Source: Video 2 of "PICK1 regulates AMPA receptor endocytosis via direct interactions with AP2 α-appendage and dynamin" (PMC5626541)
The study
The authors ask whether PICK1, which binds the GluA2 subunit of AMPA receptors, takes part in clathrin-mediated endocytosis. They use protein-binding assays, cultured rat neurons and, as here, mouse embryonic fibroblasts in which all three dynamin genes have been removed by 4-hydroxytamoxifen treatment. Without dynamin, clathrin-coated vesicles cannot be cut off from the plasma membrane, so these cells are used to study which proteins are recruited to coated pits.

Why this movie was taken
It belongs to a set of live recordings comparing PICK1 with markers of coated pits. A dynamin triple-knockout fibroblast expresses wild-type PICK1 tagged with GFP (green) and clathrin light chain tagged with RFP (red, labelled RFP-CLC); where the two signals overlap, the merge looks yellow. Imaging was by spinning-disk confocal microscopy. The large panel is the overview; boxes a and b are enlarged at right. No clock or scale bar is printed, and the frame interval is not stated.

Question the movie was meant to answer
How is PICK1 distributed relative to clathrin in these cells, and does this change over time?

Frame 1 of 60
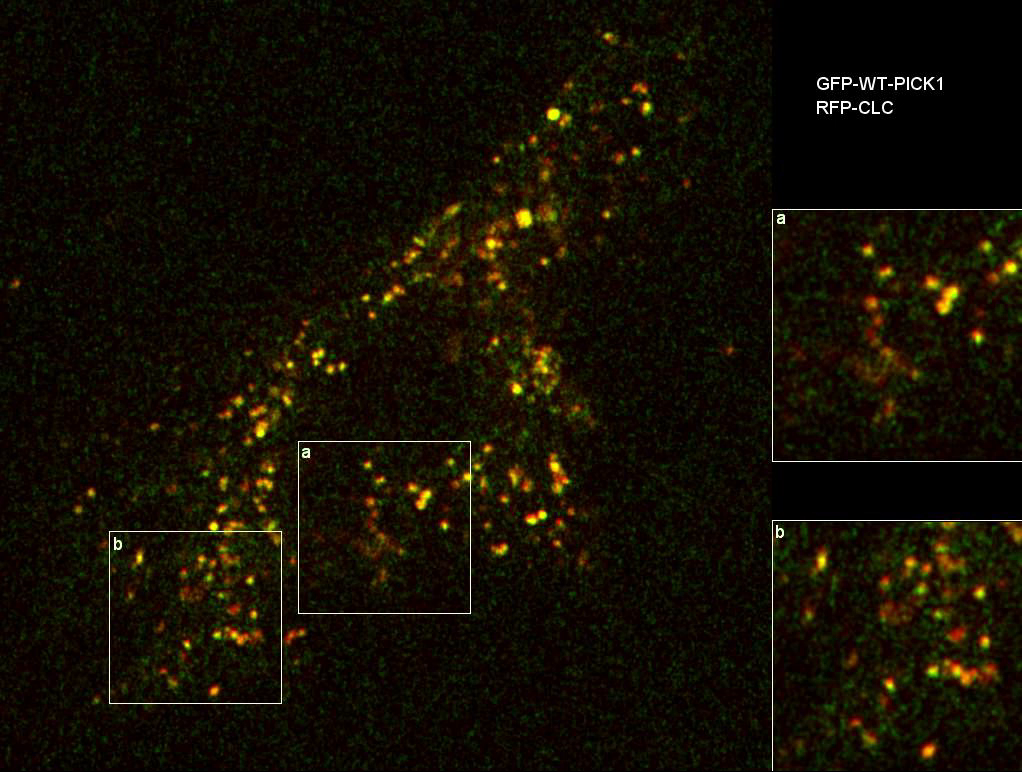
This fibroblast lacks all three dynamins, so its clathrin-coated pits can form but cannot be cut free. Normally, adaptors such as AP2 gather cargo and clathrin at the plasma membrane, the coat curves into a bud, and dynamin constricts the neck until the vesicle separates and uncoats. In other work on these knockout cells, pits stall at the neck stage and BAR-domain proteins, which bind curved membrane, accumulate there. PICK1 carries a BAR domain plus a PDZ domain that binds GluA2, so the test is whether it joins these stalled pits and stays with them.

At the start, PICK1 is already concentrated with clathrin: most discrete puncta along the cell's edges and processes carry both GFP-PICK1 and RFP-CLC. The ratio varies, with some spots in box b dominated by clathrin, so PICK1 loading probably differs between pits, perhaps with their stage. The brightest spots may be clustered pits too close to resolve. Fainter, irregular patches in both boxes could be grouped pits or clathrin on internal membranes.

Overlap at this resolution shows shared location, not direct binding, and a single frame cannot show whether the puncta are stalled; their persistence in later frames will bear on that.

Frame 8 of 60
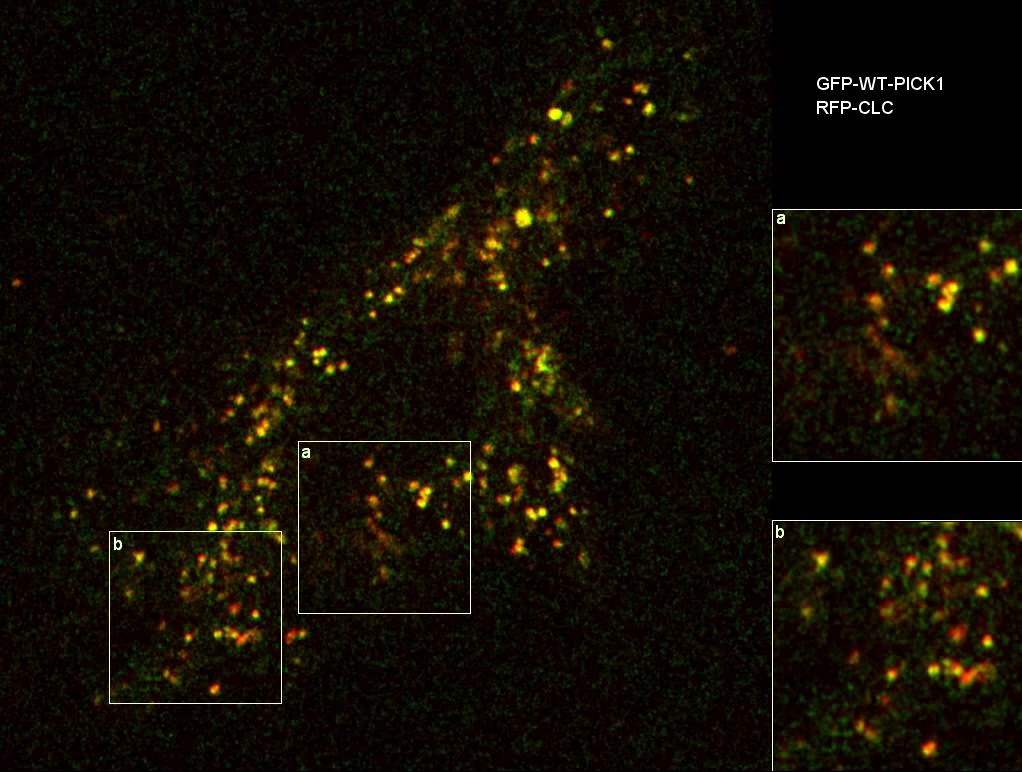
The cell holds most of its PICK1-clathrin puncta in place, as expected if pits that cannot be cut free remain tethered to the plasma membrane. The tight group in box a, the bright spots along the long edge and many spots in box b stay recognisable, with both GFP-PICK1 and RFP-CLC, so PICK1 stays with these structures rather than visiting briefly. Without a frame interval, this persistence cannot be compared with normal pit lifetimes.

Clathrin-rich spots in box b, including the isolated lowest one, remain clathrin-rich, so they show no clear progressive PICK1 loading. They may have less exposed curved neck or belong to another clathrin compartment.

Not everything is fixed: one double-labelled punctum near the lower end of the other process creeps toward its neighbours, and box a's diffuse clathrin-rich patch becomes more elongated. That remodelling favours internal membrane, perhaps endosomal, over grouped static pits, though a small focus shift could contribute.

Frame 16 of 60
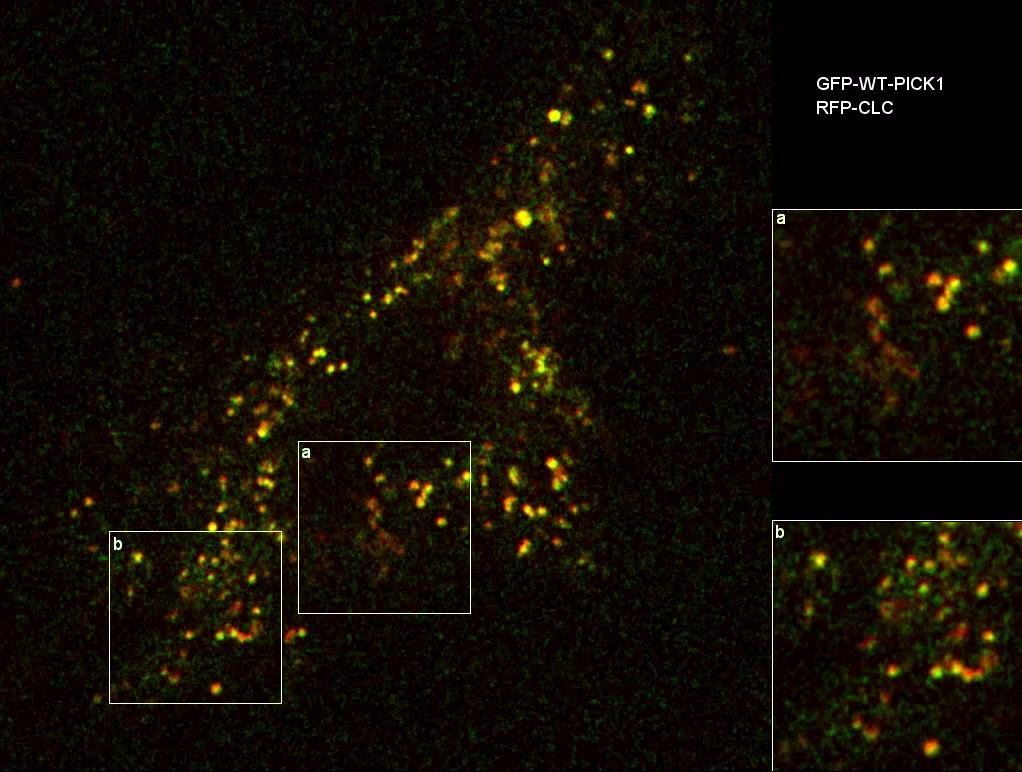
The cell keeps PICK1 and clathrin together on largely the same structures, strengthening the case for a lasting association. The pairs along the long edge and the two brightest spots keep both labels, with no wave of loss or new recruitment. This is what pits held by uncut necks should do, with PICK1 probably retained on the curved membrane there, although the neck cannot be resolved.

Being tethered still allows movement. The two bright, touching puncta in box a's group begin to draw apart, and a third double-labelled structure becomes visible between them. The lone punctum below steps slightly toward box a's clathrin-rich patch, the outermost spot near the upper tip travels inward by more than one punctum width and then stops, and the outer end of box b's row lifts; all keep both labels. Membrane or cortical movement could carry attached pits this way. The fringes on puncta mostly reflect a small fixed offset between the channels, plus some motion between exposures, so they do not map coat versus neck.

Box a's patch holds its form as a short beaded chain with a slanting arm. Its PICK1 signal is weak but follows the same outline, so this membrane carries less PICK1 relative to clathrin than the puncta do, rather than excluding it.

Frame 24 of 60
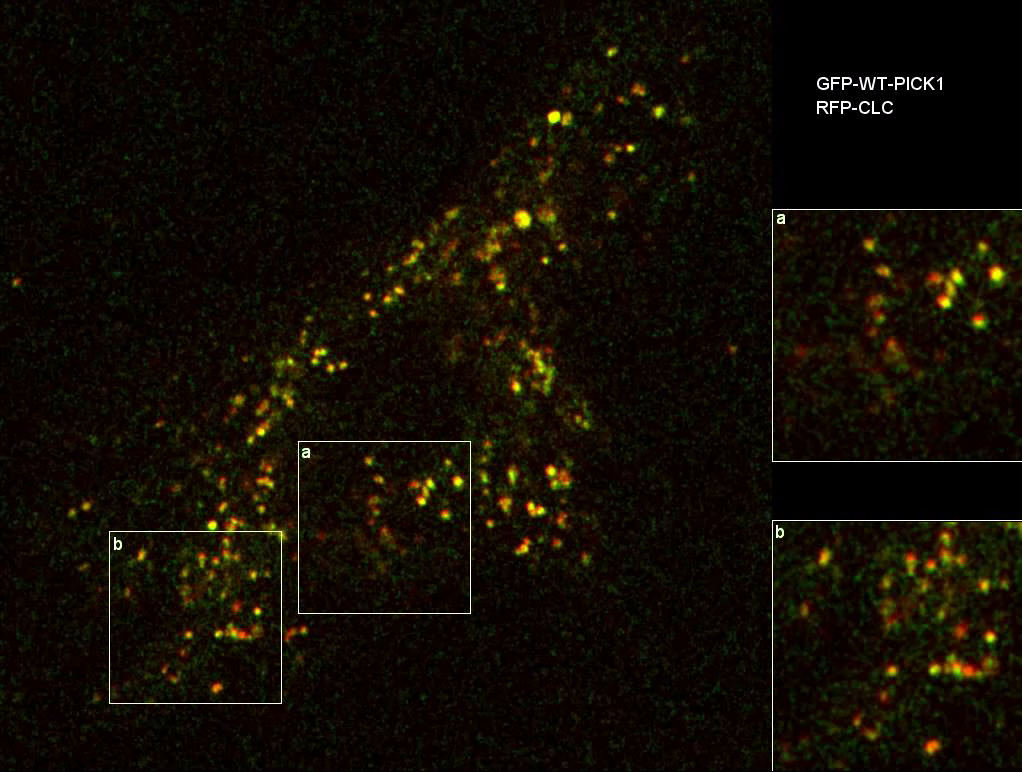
The cell still holds PICK1 on its clathrin puncta, and the association survives when the puncta move. The double-labelled punctum at the edge of box a creeps toward the compact group and slides over a fainter clathrin-rich neighbour, while the lone one below it jitters. Another near the upper tip shifts outward. The group itself opens: the upper of its two bright puncta moves away from the lower, leaving a fainter double-labelled structure between them, so this cluster holds several separable structures. Its clathrin-rich member begins to dim in PICK1 and, less, in clathrin. The two brightest spots barely move, so this is local motion rather than drift of the whole cell. Tethered pits carried by membrane or cortical actin could behave this way; mobile endosomes carrying both proteins are an alternative, since this imaging does not confirm attachment to the surface.

In box b, the row straightens slightly, but its members stay close together and unevenly loaded with PICK1. Box a's PICK1-poor clathrin chain looks more broken into beads, yet its total clathrin signal is essentially unchanged, so this is reshaping and not disassembly.

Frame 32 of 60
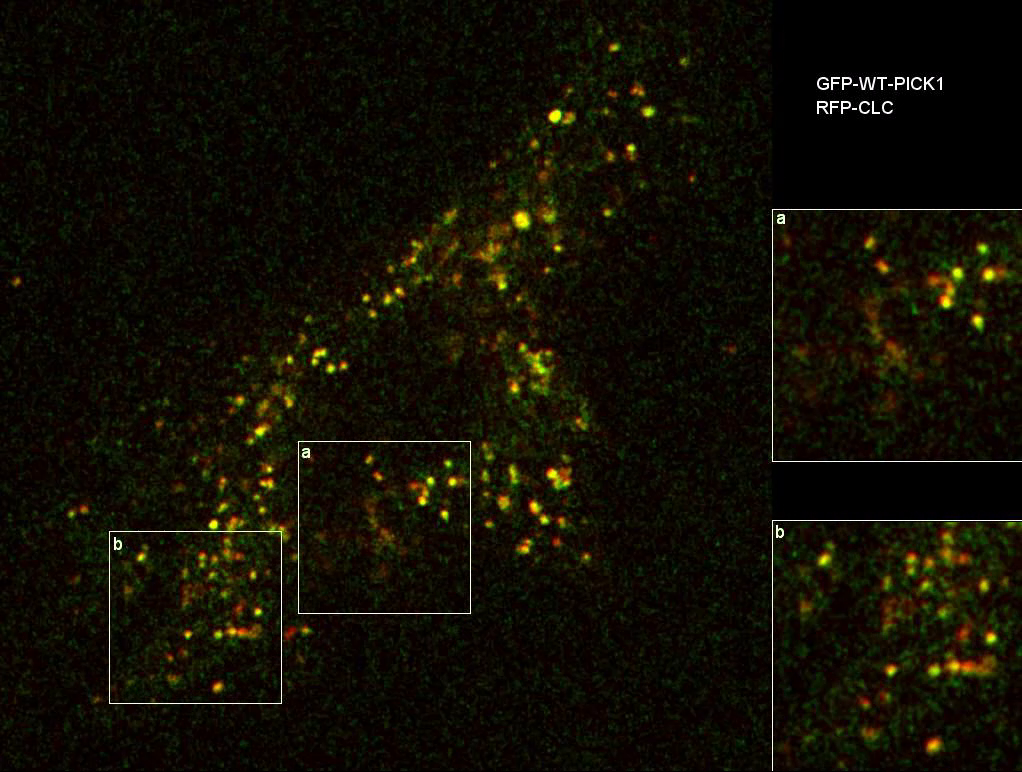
The cell keeps PICK1 and clathrin together on most puncta, without broad turnover: the pairs along the long edge and the two brightest spots retain both labels. That fits pits held by uncut necks, though it does not prove it.

Movement remains local and irregular. One double-labelled punctum near the upper tip jumps inward early, then holds still. The one at box a's edge moves a little nearer the group, and the clathrin-rich spot now visible on its outer side is probably the neighbour it slid past rather than a tail. The group's two bright puncta stay apart with the weaker structure between them, while its clathrin-rich member remains dimmer in both labels. Such short, halting steps suggest tethers pulled by membrane or cortical actin more than sustained motor-driven transport, but do not exclude endosomes.

Box a's PICK1-poor chain becomes a bent, nearly continuous strand midway and is still recognisable at the end. Its uppermost bead fades strongly in both labels while the lower arm keeps its clathrin, so the change is local: that bead may have moved in depth or left, and a whole-field focus shift explains it poorly. This supports clathrin on a mobile internal, perhaps tubular, membrane. Box b's row stays unevenly loaded with PICK1.

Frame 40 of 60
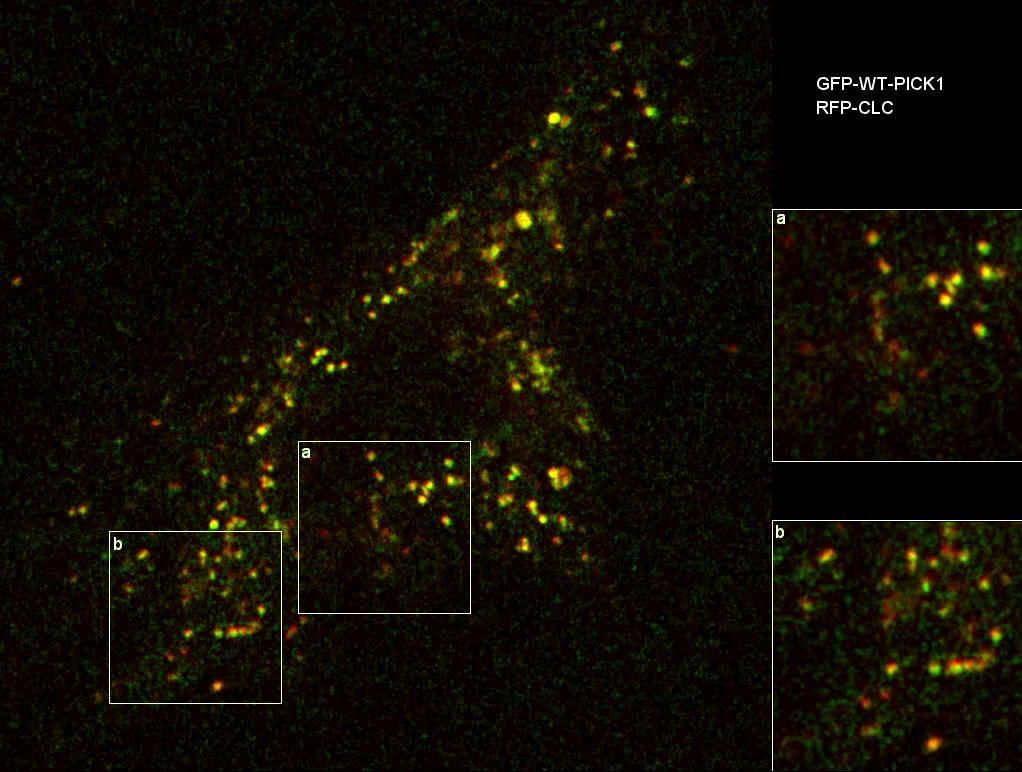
The cell still keeps PICK1 with clathrin on most puncta, with no broad loss or recruitment, as stalled pits would allow. Box a's group begins to close again as its upper bright punctum moves back toward the lower one. The group's clathrin-rich member brightens in both labels late in the stretch, so its earlier dimming was not lasting loss. The punctum that came in from box a's edge now stays still with its clathrin-rich neighbour beside it. The lone punctum below edges away from the group, reversing its earlier approach; this back-and-forth fits tethered motion, though endosomes can also jiggle.

Box b's row bends up at one end, and its members look more evenly double-labelled. PICK1 signal in the row does not rise; its clathrin signal has fallen faster, partly as expected from bleaching, so this is not evidence of PICK1 loading. A clathrin-rich spot just above the row has faded by the end, through loss, movement or focus.

Box a's PICK1-poor strand straightens, then segments again, and a small clathrin-rich spot becomes distinct at the end of its slanting arm and persists. It may be a coated domain on the same internal membrane, but no separation is visible.

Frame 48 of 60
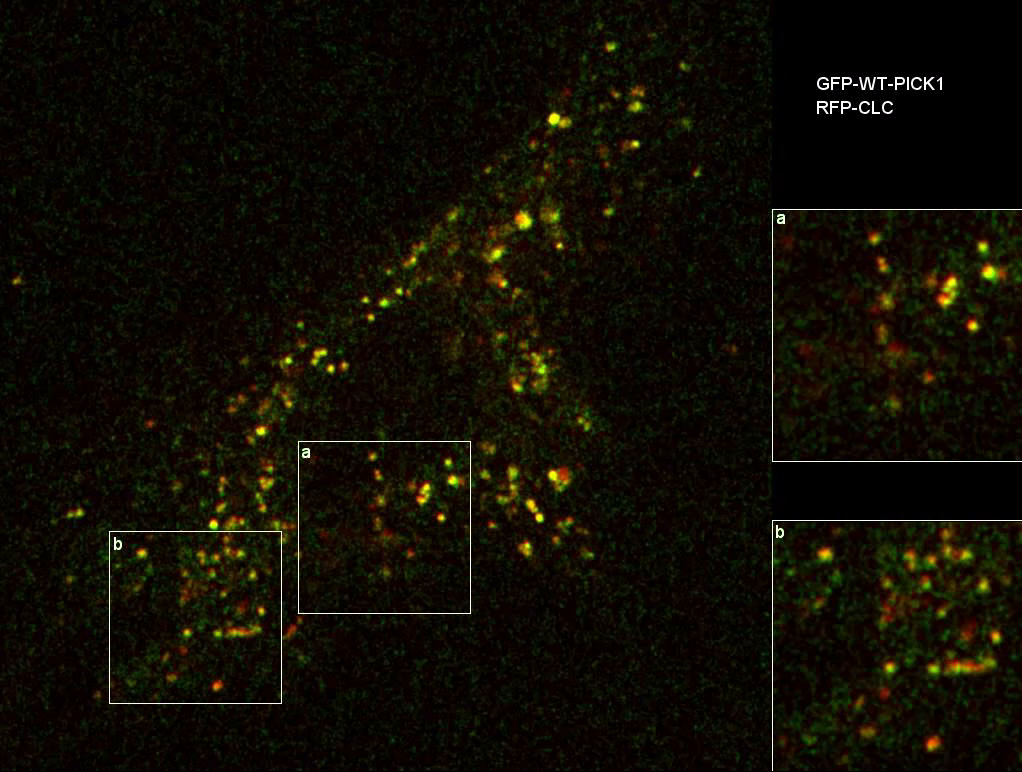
The cell still shows no general release of PICK1 from clathrin, and the pairs along the long edge and the two brightest spots persist. The clearest movement is near the upper tip: the bright double-labelled punctum there leaves its place early, crosses about two punctum widths within a few frames, and then stays beside a clathrin-rich neighbour, keeping both labels. A step followed by rest could be a pit pulled along with its membrane or a transported endosome.

In box a's compact group, the clathrin-rich member dims again, losing roughly half of both labels, while its two double-labelled neighbours finish closer together. Because clathrin and PICK1 fall together, movement in depth or loss of the whole structure is more likely than release of PICK1 alone. The lone punctum below drifts slowly back toward the group.

Box b's row straightens again with a clathrin-rich middle, but its overall PICK1-to-clathrin balance hardly changes. Clathrin signal is visible again just above the row, making permanent loss of the earlier spot less likely.

Box a's clathrin strand first forms a bent line, then beads, and a bead carrying both labels is again distinct at its upper end. That fits coated domains along a reshaping internal membrane.

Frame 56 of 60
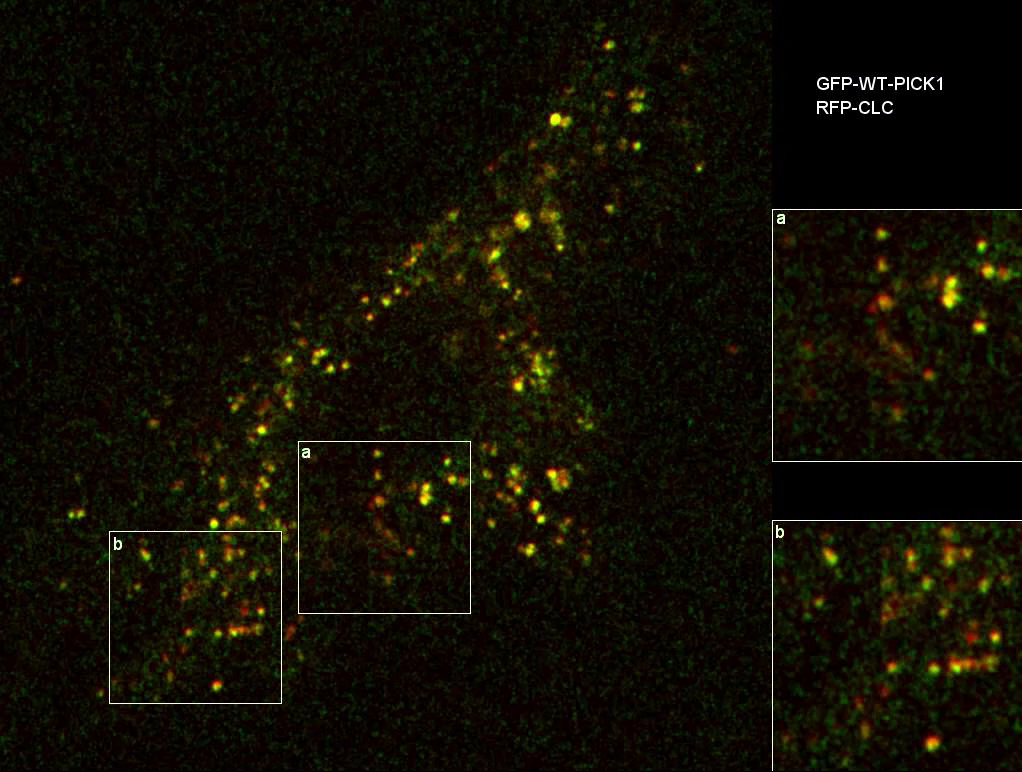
The cell is still holding PICK1 on its clathrin puncta, with no broad release or recruitment: the pairs along the long edge, the two brightest spots and the close pair in box a's group keep both labels. Stalled pits would do this, though the recording cannot show whether their necks are uncut. The lone punctum below that group steps away, then comes partly back, still double-labelled, which again suggests restrained motion. By the end a faint, PICK1-containing spot has appeared on its side nearest the group; whether it separated from the lone punctum or came into focus cannot be told. The dimmed, clathrin-rich member of the group stays faint beside its bright neighbours. A whole-field focus shift therefore explains it less well, but its own movement in depth could, so PICK1 loss remains unproven.

Box a's PICK1-poor strand reshapes from beads through a hook into a faint slanting streak, with a punctum carrying both labels at its upper end, consistent with a flexible internal membrane bearing coated domains. In box b, the row becomes more beaded, favouring several neighbouring coated structures over one continuous coat. The clathrin-rich spot above it is distinct again, so the earlier fading was not lasting disassembly.

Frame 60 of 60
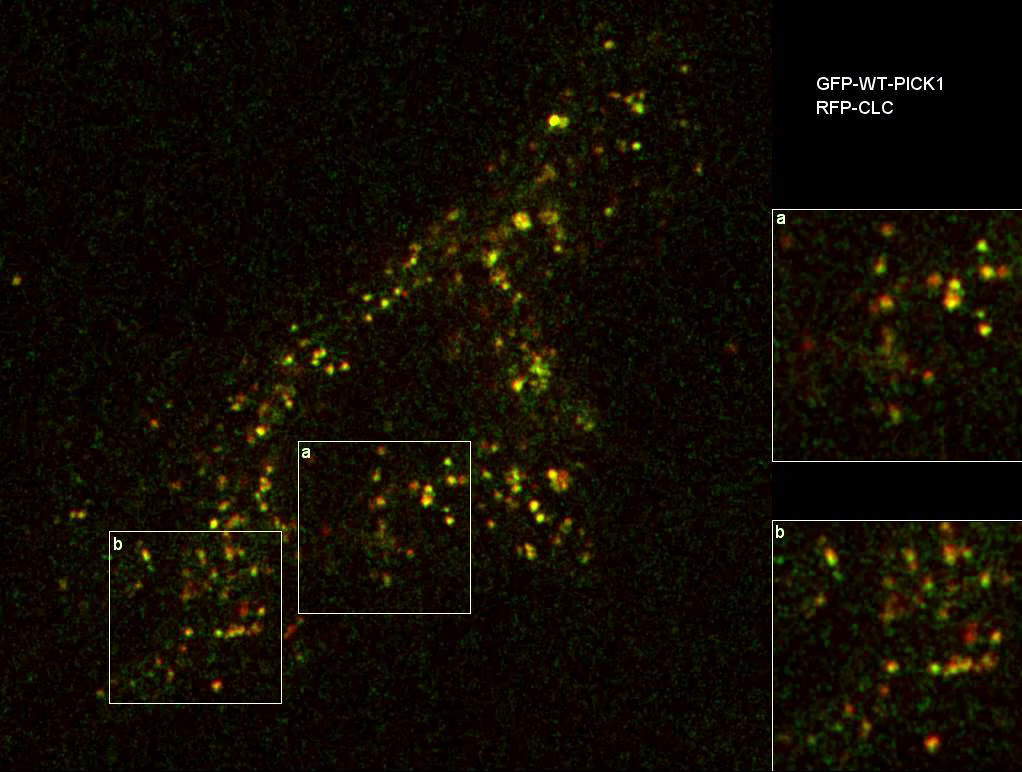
The cell ends the recording with PICK1 still on most of its clathrin puncta: the pairs along the long edge and the two brightest spots keep both labels, with no general recruitment or release. This answers the movie's question as lasting co-residence, probably on pits whose necks cannot be cut. The frames do not show those necks, a direct PICK1-clathrin interaction, or what a dynamin-containing cell would do.

In box a's group, the dimmed member becomes distinct again, clathrin-rich but with some PICK1, so its earlier fading was not lasting loss and movement in depth now seems likelier. The lone punctum below shifts slightly away again, still double-labelled, and the small spot beside it persists, relatively rich in PICK1.

Box a's strand shortens from a slanting streak into a more diffuse patch, still with the weaker PICK1 signal it has carried from the start, consistent with a reshaping internal membrane. Box b's row remains beaded and mostly double-labelled, while the spot above it stays clathrin-rich, so PICK1 loading differs between clathrin structures to the end.

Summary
In this dynamin-null fibroblast, clathrin can coat and bend the plasma membrane, but coated pits cannot be cut free. In other work on these cells, pits stall and curvature-binding BAR proteins gather at their necks. PICK1 has a BAR domain, so it could be retained there.

PICK1 is already concentrated with clathrin at frame 1, so its recruitment was not captured. About 85-90% of the bright puncta can be followed to frame 60, typically ending less than one punctum width from where they began, with no general release of PICK1. Movement is local: the upper-tip punctum steps about two widths to a neighbour (frames 40-43), box a's group opens (by frame 24) and closes again (by frame 48), and the lone punctum below it wanders back and forth. A tethered pit or an endosome might do this. Box b's row straightens by frame 32 and is beaded again by frame 60. Box a's clathrin-rich strand reshapes throughout, and its upper bead fades (frames 24-32) and returns (by frame 48) in both labels; it carries weak PICK1 from the start and is probably internal membrane. The frame interval is unknown, so none of these durations can be given in seconds.

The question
PICK1 shares most discrete puncta with clathrin, and this stays stable: in sampled frames from 1 to 60, about two-thirds of clathrin puncta carry detectable PICK1, against 3-4% expected by chance, and about nine-tenths of PICK1 puncta carry clathrin. Frames 1, 16, 32, 48 and 60 show it best, in the long-edge pairs. Loading is uneven: box b's lowest spot stays clathrin-rich throughout, and box a's strand is PICK1-poor. The two brightest spots are saturated in both channels, so their ratio cannot be read.

The movie answers clearly that the two co-reside persistently at this resolution. Local intensities fluctuate, but clathrin and PICK1 usually dim and recover together, and the slow drift in ratio includes faster loss of clathrin signal, as bleaching would give. In a companion recording, a PICK1 mutant labelled DD-AA gathers mainly beside the nucleus and meets clathrin puncta only about twice as often as chance, so the strong overlap here is not a general result of expressing tagged PICK1. The movie does not show direct binding, neck localisation, recruitment order or dependence on dynamin loss; a dynamin-containing control would be needed for the last.

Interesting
1. PICK1 loading differs between clathrin structures, most consistently in box b's lowest spot. Pits may differ in stage, cargo or neck shape. I am fairly sure of the difference, not its cause. Correlative electron microscopy, with AP2 and a neck marker such as endophilin, could test it.

2. Box a's strand reshapes repeatedly and has less PICK1 relative to clathrin than nearby puncta. It may be an endosomal or Golgi-derived tubule with coated domains. I am moderately confident that it is internal. TIRF, a surface-accessibility assay, and endosomal and Golgi markers would help.

3. Closely spaced structures stay together while they move: box b's row bends and straightens, and box a's group opens and closes. They may share a membrane fold or an actin-linked tether; this is a guess, and chance proximity is possible. Super-resolution imaging with an actin marker, followed by acute actin depolymerisation, would show whether these groups depend on actin.

